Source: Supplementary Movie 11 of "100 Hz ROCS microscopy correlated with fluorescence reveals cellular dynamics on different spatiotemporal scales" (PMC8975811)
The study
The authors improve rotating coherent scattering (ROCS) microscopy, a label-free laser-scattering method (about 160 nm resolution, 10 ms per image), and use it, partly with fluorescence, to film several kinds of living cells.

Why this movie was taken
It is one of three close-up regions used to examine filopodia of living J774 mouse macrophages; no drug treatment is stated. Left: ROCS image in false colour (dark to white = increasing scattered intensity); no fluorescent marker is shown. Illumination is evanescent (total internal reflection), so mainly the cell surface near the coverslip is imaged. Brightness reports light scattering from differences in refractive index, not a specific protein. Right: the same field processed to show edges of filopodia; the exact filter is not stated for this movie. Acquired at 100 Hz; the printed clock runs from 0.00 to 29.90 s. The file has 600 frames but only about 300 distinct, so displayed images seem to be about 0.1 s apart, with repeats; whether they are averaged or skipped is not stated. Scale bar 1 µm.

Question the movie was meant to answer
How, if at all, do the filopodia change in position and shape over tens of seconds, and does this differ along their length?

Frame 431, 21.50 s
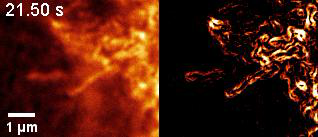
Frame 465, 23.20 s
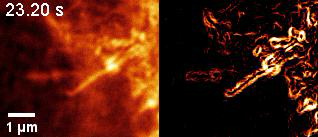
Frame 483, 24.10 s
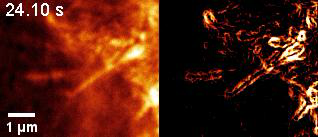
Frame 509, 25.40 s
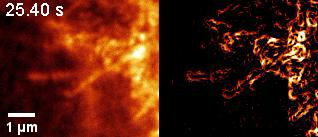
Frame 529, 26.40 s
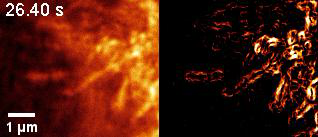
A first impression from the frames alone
The second tip advance may be a separate or kinked distal piece, not lengthening of the shaft. Seen: around 21.2-21.35 s the visible end steps outward by about 0.3 µm (eye estimate), turned toward the outer protrusion instead of along the shaft axis. It still looks slightly hooked at 22.2-23.2 s. By 27.3 s the continuous shaft ends near its pre-advance place, and at 28.15-29.4 s a faint spot sits alone at the advanced place. Inference: the gap lies close to where the end turned, so the late advance could be a flexible distal segment settling, a tip adhesion, or a second object meeting the tip. This weakens my summary's reading of the advance as tip growth at about 0.05 µm/s. The first advance (5.5-12.4 s) is not affected.

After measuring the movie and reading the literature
Bent filopodium end appears suddenly, then looks separate
In one filopodium of one macrophage, a bent end about 0.3 µm long came into view faster than the filopodium had been growing; it was joined to the shaft at first, and the gap seen later is only a partial dimming like dark bands on two other protrusions.

The finding asks whether the second advance of this filopodium is shaft growth or a bent, perhaps separate, end. The doubt about plain growth is justified; a separate piece is not shown. Height, membrane continuity and adhesion could not be tested, so the mechanism stays inferred, and there is one event in one cell.

The tip was nearly still until about 20 s. On a curved kymograph it then went from 1107 to about 1400 nm, 0.2 µm of it centred on 20.91 s at an apparent 1 µm/s. Earlier growth was 94 nm/s; afterwards it crept at 19 nm/s. The first reader's average of 0.05 µm/s therefore joins different things. The new end lay 35-55 degrees off the shaft.

I tested growth directly by timing when each position brightened. Near the step the positions brightened almost together, while the earlier growth gave a front at 0.10 µm/s. But a longer window speaks partly against me: the first 0.17 µm then appears to advance at about 0.15 µm/s over the preceding second, during which a bright limb swept past. Some growth before the step is therefore possible. Faint signal beyond the tip at 20.0 s extends as far as the final tip and arises within a frame or two, so it may be haze or compression and I no longer use it.

The gap is better understood. It was absent when the end appeared, deepened over 6-8 s, and at 28-30 s still kept 40% of local contrast. Movie 10 provides one tracked filopodium that grows through three places which remain dark bands, and the outer protrusion in the main movie forms a similar gap. A gap alone is thus weak evidence for a separate object. Against one object, sideways fluctuations of end and shaft decouple late, and spot and shaft intensities correlate weakly throughout.

The kinked step was confirmed in none of the other 3 movies opened. Movie 10 has one faint bent end near 4.5 s as a possible counterpart; Movies 8 and 9 were not tracked.

The paper reports searching tips on resting shafts but neither plots nor describes this event, in Fig. 3 or in the supplement parts read. Bending and sweeping filopodia are known. My reading, at about 0.45, is a flexible end of the same filopodium coming into the evanescent layer. Its main use is as a caution that visible tip advance in this imaging need not be growth. A membrane label with height readout and the raw 100 Hz stack would decide.

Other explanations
1. Partial true growth, then settling. For: 0.15 µm/s over the first 0.17 µm, creep of 19 nm/s later. Against: the fast off-axis part. About 0.2.
2. Second object or filopodium meeting or sliding along the tip. For: bright limb 0.6-0.8 s before; mobile faint objects below the tip at about 6, 12 and 17.5 s; decoupled fluctuations. Against: piece appears joined; shaft box gains no lasting brightness (275-297 before, 248-319 after). About 0.15.
3. Tip adhesion with a thinning, actin-poor neck behind it. For: spot stays and brightens while the gap dims. Against: similar bands occur mid-shaft in Movie 10; nothing separates it from height or interference. About 0.15; it can follow the best reading.
4. Display, compression or drift. No frozen frames, no global jump at the step, only about 7% zero-difference pixels in the dark area; kink seen in the raw panel. Block edges are visible in dark areas of Movie 10, so faint signals are less secure. About 0.05 for the step itself, more for the faint signal at 20.0 s.

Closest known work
Nearest: PMC8975811 (source; passages and Fig. 3 opened): same cells and movie; searching tip on a resting shaft, elongation. Left as new: one timed, bent, fast-appearing end whose later gap is partial.
PMC8960877 (passages opened): filopodia rotate, sweep, bend and buckle; cites macrophage filopodium sweeping at 1.2 rad/s. Fluorescent actin, longer scales.
PMC4964612 (passages opened): TIR-ROCS of J774; filopodium bends sideways 7 deg within 64 ms; image contains interference between scatterers. No kinked appearance or gap.
PMC10585809 (passages opened): vesicles at macrophage filopodium tips; a tip spot can be a separate body; no link to this event.
PMC6689027 (abstract only): tip adhesion and force-induced growth.

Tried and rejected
Straight-axis kymograph misses part of the step. Ridge fits before the advance followed no real ridge distally and are not used. Threshold 120 is too close to haze. Movie 10 ridge follower failed near 2, 10, 26 and 30 s; its first kymograph had an axis at half the true clock. Movie 10 threshold jumps: 1003 nm/s at 3.4 s (threshold 110) is not visible as tip motion in the frames; 28.8 s is recovery from a detection flip. My earlier use of the signal before the step as support for a raised end is withdrawn. Search for known J774 filopodium stepping found nothing relevant.

